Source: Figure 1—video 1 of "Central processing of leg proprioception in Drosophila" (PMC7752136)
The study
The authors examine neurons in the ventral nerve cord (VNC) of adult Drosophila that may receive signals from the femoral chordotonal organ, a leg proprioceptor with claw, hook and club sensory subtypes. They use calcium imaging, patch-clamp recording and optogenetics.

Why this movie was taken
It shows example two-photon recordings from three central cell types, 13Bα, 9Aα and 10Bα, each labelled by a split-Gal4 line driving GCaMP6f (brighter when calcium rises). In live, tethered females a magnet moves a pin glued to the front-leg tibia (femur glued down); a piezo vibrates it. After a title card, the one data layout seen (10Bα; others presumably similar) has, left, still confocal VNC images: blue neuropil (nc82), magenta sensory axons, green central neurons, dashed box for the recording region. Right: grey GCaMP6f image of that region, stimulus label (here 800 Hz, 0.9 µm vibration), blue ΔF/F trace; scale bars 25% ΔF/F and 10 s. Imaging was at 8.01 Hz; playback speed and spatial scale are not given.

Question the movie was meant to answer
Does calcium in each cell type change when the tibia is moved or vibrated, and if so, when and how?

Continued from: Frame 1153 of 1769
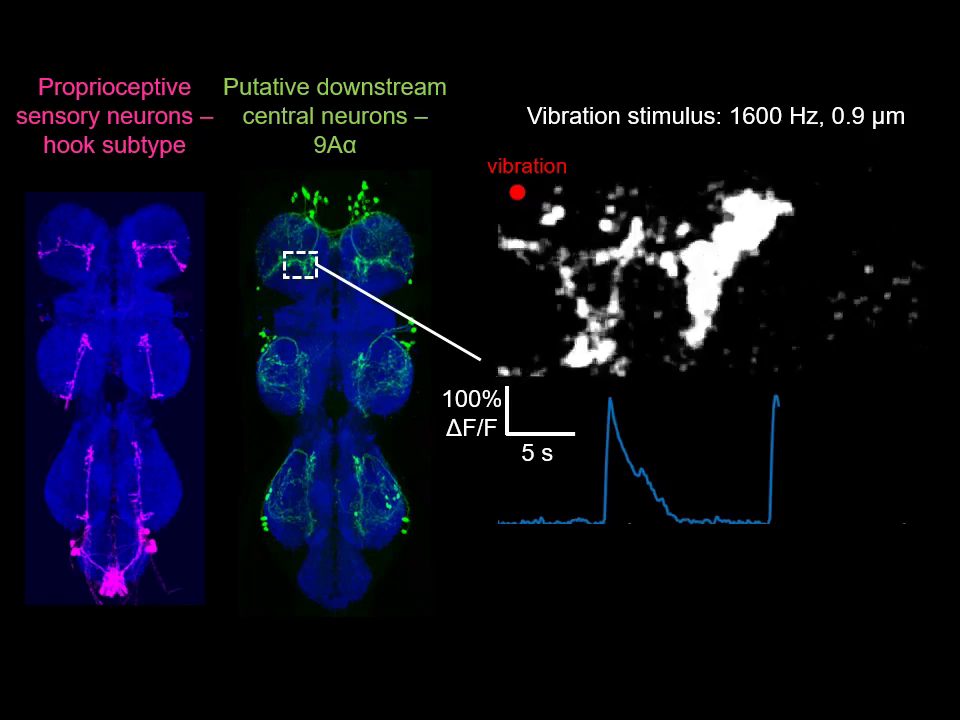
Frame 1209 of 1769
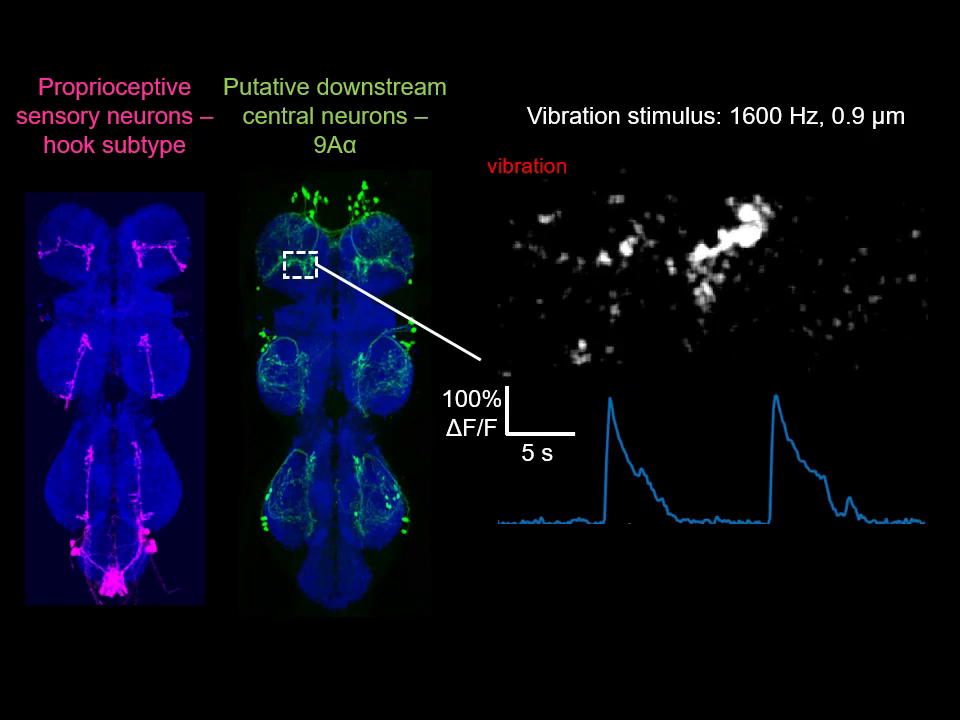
9Aα neurons keep receiving excitation during the second vibration, though it weakens. GCaMP6f falls from about 270% to 120% ΔF/F within roughly 2 s of the peak and lingers near 100%. When the vibration ends, about 4 s after onset, it drops to about 20% in about a second. Because calcium can clear this fast, the slower decline before it probably reflects continued, adapting spiking rather than clearance alone. The shoulder that lasts until stimulus offset favours ongoing club-like input over a single flexion at piezo onset, although the connection remains untested.

A smaller transient, to about 50-55%, follows without vibration and was absent after the first response. It could be spontaneous input or an attempted leg movement; a fixed off-response should have repeated. 9Aα then stays at baseline for about 4 s, its arbor dimming to resting glow. If inhibitory, it would give strong inhibition at onset, then a weaker tail during vibration.

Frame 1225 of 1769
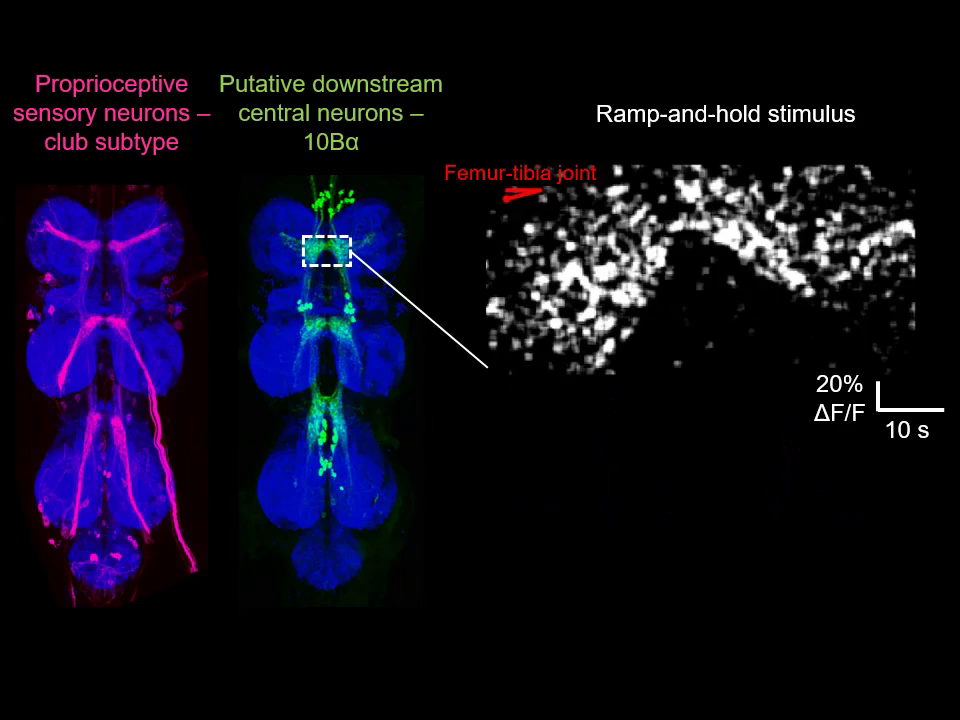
10Bα neurons are placed to take movement and vibration signals from a leg and share them across the cord. In the club map, sensory axons run from each leg's side of the cord toward the midline, and fainter tracts link the neuromeres. 10Bα arbors are densest in that same medial zone in T1, T2 and T3, bridging the midline and joined by lengthwise tracts. This contrasts with the largely one-leg arbors of 9Aα. In connectome work, individual 10B-lineage neurons take input mainly from one leg and project to the opposite and adjacent legs (PMC12048489), so these arbors probably distribute one leg's signal more than each cell pools many, although overlap between separate cords shows no synapses. The 10B lineage is cholinergic (PMC6504232), so these cells are probably excitatory.

In this new recording, 10Bα neurites on both sides of the T1 midline form an arch of speckled GCaMP6f with the joint fully flexed. No trace has begun, so this is probably resting fluorescence. Club drive predicts brief calcium rises during both extension and flexion, fading during holds, unlike 13Bα's lasting signal or 9Aα's flexion-only pulses.

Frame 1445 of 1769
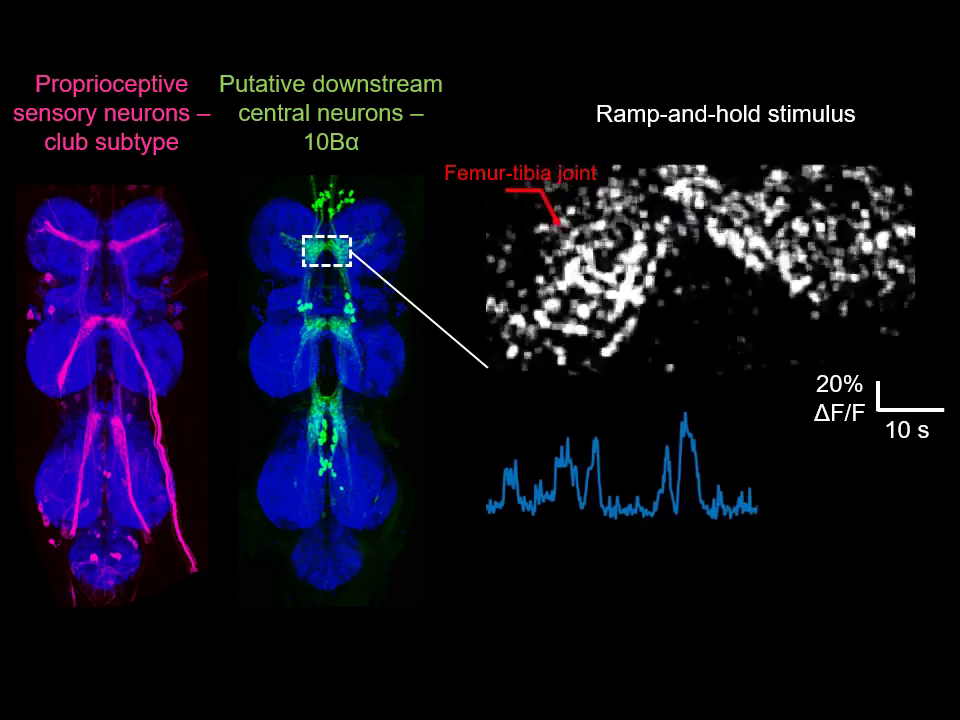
10Bα neurons produce brief calcium rises that do not track joint angle and follow the joint's movement only loosely. The first, about 30% ΔF/F, starts more than a second before the tibia first moves, while the leg is held fully flexed, so it cannot be driven by the imposed step; spontaneous input or the fly's own effort could explain it. As the tibia then extends to about 168°, irregular transients of roughly 40-50% appear. One rises with its step and another more than a second before, and the largest, near 65%, starts with the step to greatest extension. Each returns to near baseline, unlike 13Bα, and responses during extension distinguish 10Bα from 9Aα.

Many steps fail altogether: calcium stays nearly flat for about 8 s while the joint opens from roughly 100° to 134°, and folding back to about 117° brings only small fluctuations. Weak club input, a threshold, inhibition or the fly's state could explain this. Clear movement tuning is therefore not yet shown. In a whole-cell recording from the same study, a 10Bα cell depolarises briefly at most steps in both directions, so calcium here may miss much of the movement signal.

The early transients light up neurites on one side of the midline, probably that of the moved leg, while the other side hardly changes. The two transients nearest full extension also brighten the far side, though only about a quarter as much, so excitation is mainly but not strictly local.

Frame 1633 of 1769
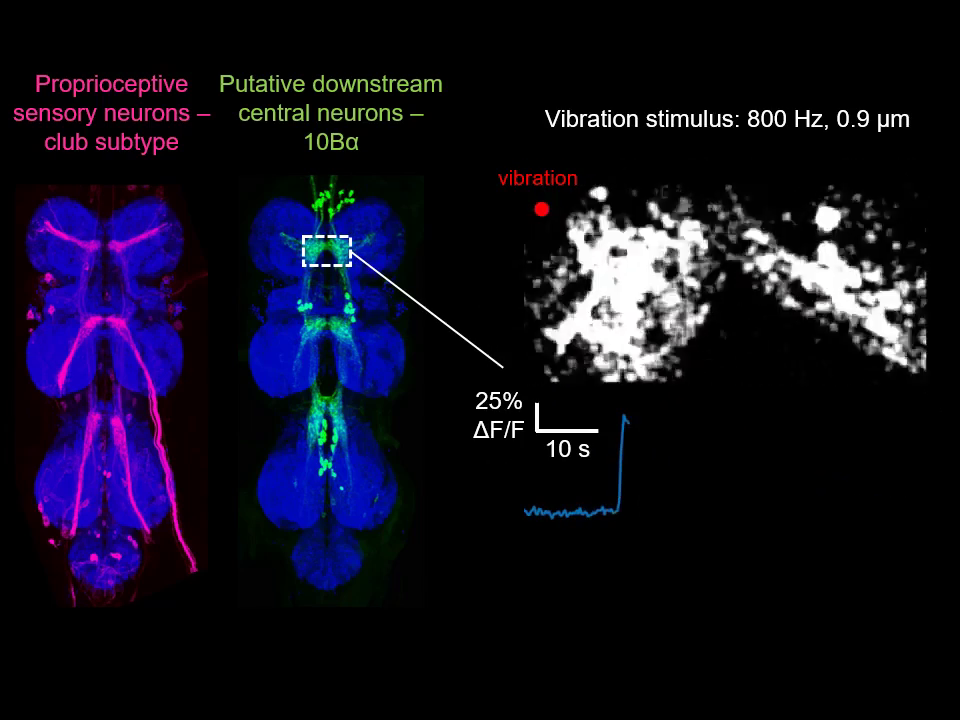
10Bα neurons now answer tibia vibration much more strongly and reliably in time than joint movement. After about 15 s of flat baseline, GCaMP6f climbs to roughly 85% ΔF/F in about a second as the stimulus comes on, and has only just turned down, so persistence cannot yet be judged. Club neurons are the only chordotonal subtype that responds to tibia vibration in other work (PMC12048489), making them the likely source, perhaps because vibration recruits many club cells together.

Excitation reaches the 10Bα neurites on both sides of the midline, although more strongly on the side that led during movement. The far side brightens about a third as much as the near side, only modestly more than in the transients near full extension. It probably spreads along midline-crossing neurites, though vibration travelling through the body to the other leg could also contribute.

Before this separate recording, folding the leg to full flexion was accompanied by one transient near 25-30%, which began about a second after a step, then a lower, irregular rise that spanned several steps and faded. 10Bα is thus active during flexion as well as extension, but the loose timing does not show that flexion drives it. If excitatory, these cells would broadcast vibration more than posture.

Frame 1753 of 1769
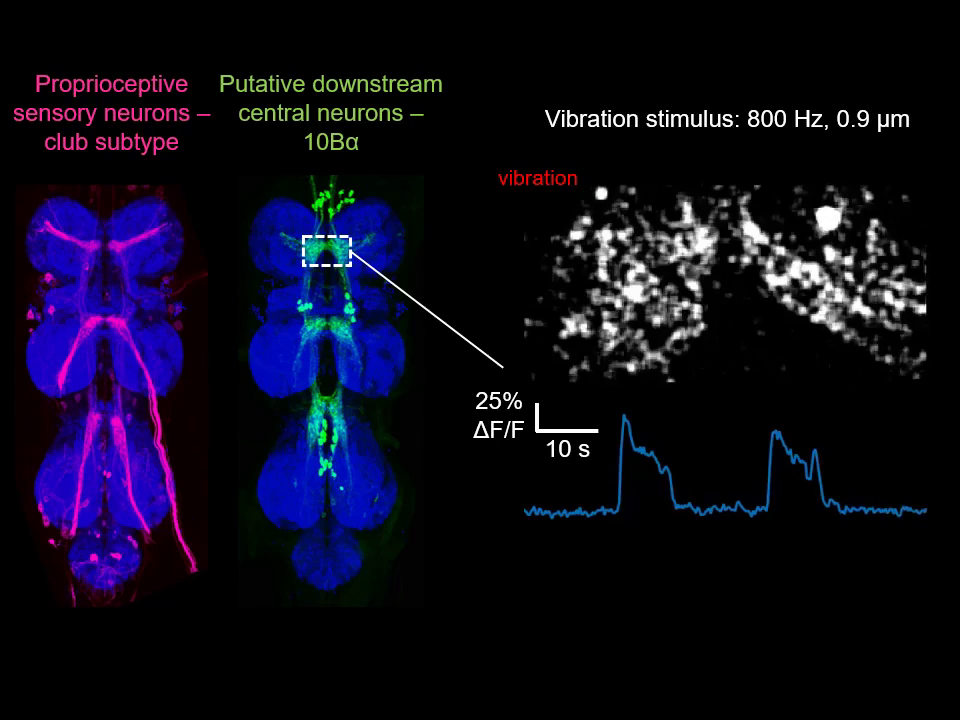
10Bα neurons stay excited through the whole of each vibration, so club-like input reaches them continuously rather than only at onset. GCaMP6f falls from about 85% to 55% ΔF/F within roughly 2-3 s, then declines slowly along a shoulder. The vibration lasts about 8 s, and only as it ends does calcium drop steeply, to about 10% within a second. The second response follows a similar course about 24 s later, from about 70%, and collapses at the same stimulus offset. The input therefore stops with the stimulus.

Neurites on both sides brighten again and return to resting glow, so the bilateral spread is repeatable. The smaller second peak, after 15 s of quiet, could be lingering synaptic depression or trial variation. Each response has a late bump, much larger the second time (to about 55%). It begins before the vibration ends, so it is added excitation during the stimulus, not an off-response.

Four seconds into vibration, 10Bα calcium is still about two-thirds of its peak, against roughly a fifth to a third in 9Aα, so 10Bα probably adapts less, although the stimuli differ in frequency. If excitatory, it could sustain a vibration signal to both sides of the body. In another movie from the study, activating 10Bα makes walking flies pause, so one use may be to stop walking when the ground shakes.

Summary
Chordotonal neurons in the femur report tibia movement to central neurons in the leg neuropil, and three central cell types extract different features. Times within recordings come from the trace scales.

13Bα calcium follows extended angles (frames 325-665). It rises stepwise to about 150% ΔF/F near full extension, stays high for several seconds, and is flat through roughly 25 s of flexed-range steps and hold.

9Aα gives pulses about every 3 s, one per flexion step except the first 6° one, and barely responds to extension (frames 681-1089). Two 1600 Hz vibrations of about 4 s, 12 s apart, raise it to 260-270% within about half a second; it adapts while the vibration lasts and reaches baseline soon after it ends, apart from one later small transient (frames 1090-1209).

10Bα gives irregular transients during the movement sweep, only loosely tied to the steps; the first starts before the tibia moves (frames 1225 to before 1579). Two 800 Hz vibrations of about 8 s raise it to 85%, then about 70% some 24 s later, and it falls only when each ends (frames 1630-1753).

If 13Bα and 9Aα are inhibitory and 10Bα excitatory, as their lineages suggest (PMC6504232), posture, flexion and vibration would have different effects on leg circuits.

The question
Yes: calcium changes in all three types, but the movie answers only partly. 13Bα signals extension tonically (frames 545, 665), clearly in one sweep. 9Aα responds briefly to flexion and strongly to vibration onset (frames 901, 1089, 1093, 1153, 1209), clearly; the vibration response repeats. 10Bα responds throughout vibration (frames 1633, 1753), but its movement response is not established by calcium here, because several transients do not start with a step (frames 1252, 1445).

The movie shows no vibration test of 13Bα, matched frequencies or more than one example recording per condition. Overlapping anatomy makes claw, hook and club input plausible but does not show connections. Inhibition and small depolarisations could be missed: in the study's whole-cell movie, a 13Bα cell also steps with angle in the flexed range, 9Aα cells respond weakly to extension, and a 10Bα cell depolarises at most steps in both directions.

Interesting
1. 9Aα adapts during vibration more steeply than 10Bα: after 4 s it keeps about a fifth to a third of its peak, against two-thirds, yet it recovers within about 6 s of quiet (frames 1149-1209, 1753). 9Aα may emphasise onset through synaptic depression or recruited inhibition. Moderately sure, because frequency differs. Test: give both types identical vibrations, patch them, and block GABA receptors.

2. 10Bα neurites on the far side of the midline barely brighten during early movement transients, but brighten by about a quarter as much as the near side close to full extension and about a third as much during vibration (frames 1300, 1393, 1633, 1702). Near-side strength alone does not explain this, as some strong early transients stay one-sided. 10B neurons project to the opposite leg (PMC12048489), so different cells may be recruited, or vibration may reach the other leg. The pattern is fairly sure, its cause not. Test: silence or remove the opposite leg's chordotonal organ, or activate club axons from one leg optogenetically.

3. 9Aα flexion pulses are largest as the joint folds from about 116° to 77°, although neighbouring steps are of similar size (frames 901, 1089). Joint angle may gate the movement signal, perhaps through claw-driven inhibition. Low confidence: one sweep, so step order is confounded with angle. Test: randomise the starting angle at constant speed, then silence claw neurons.

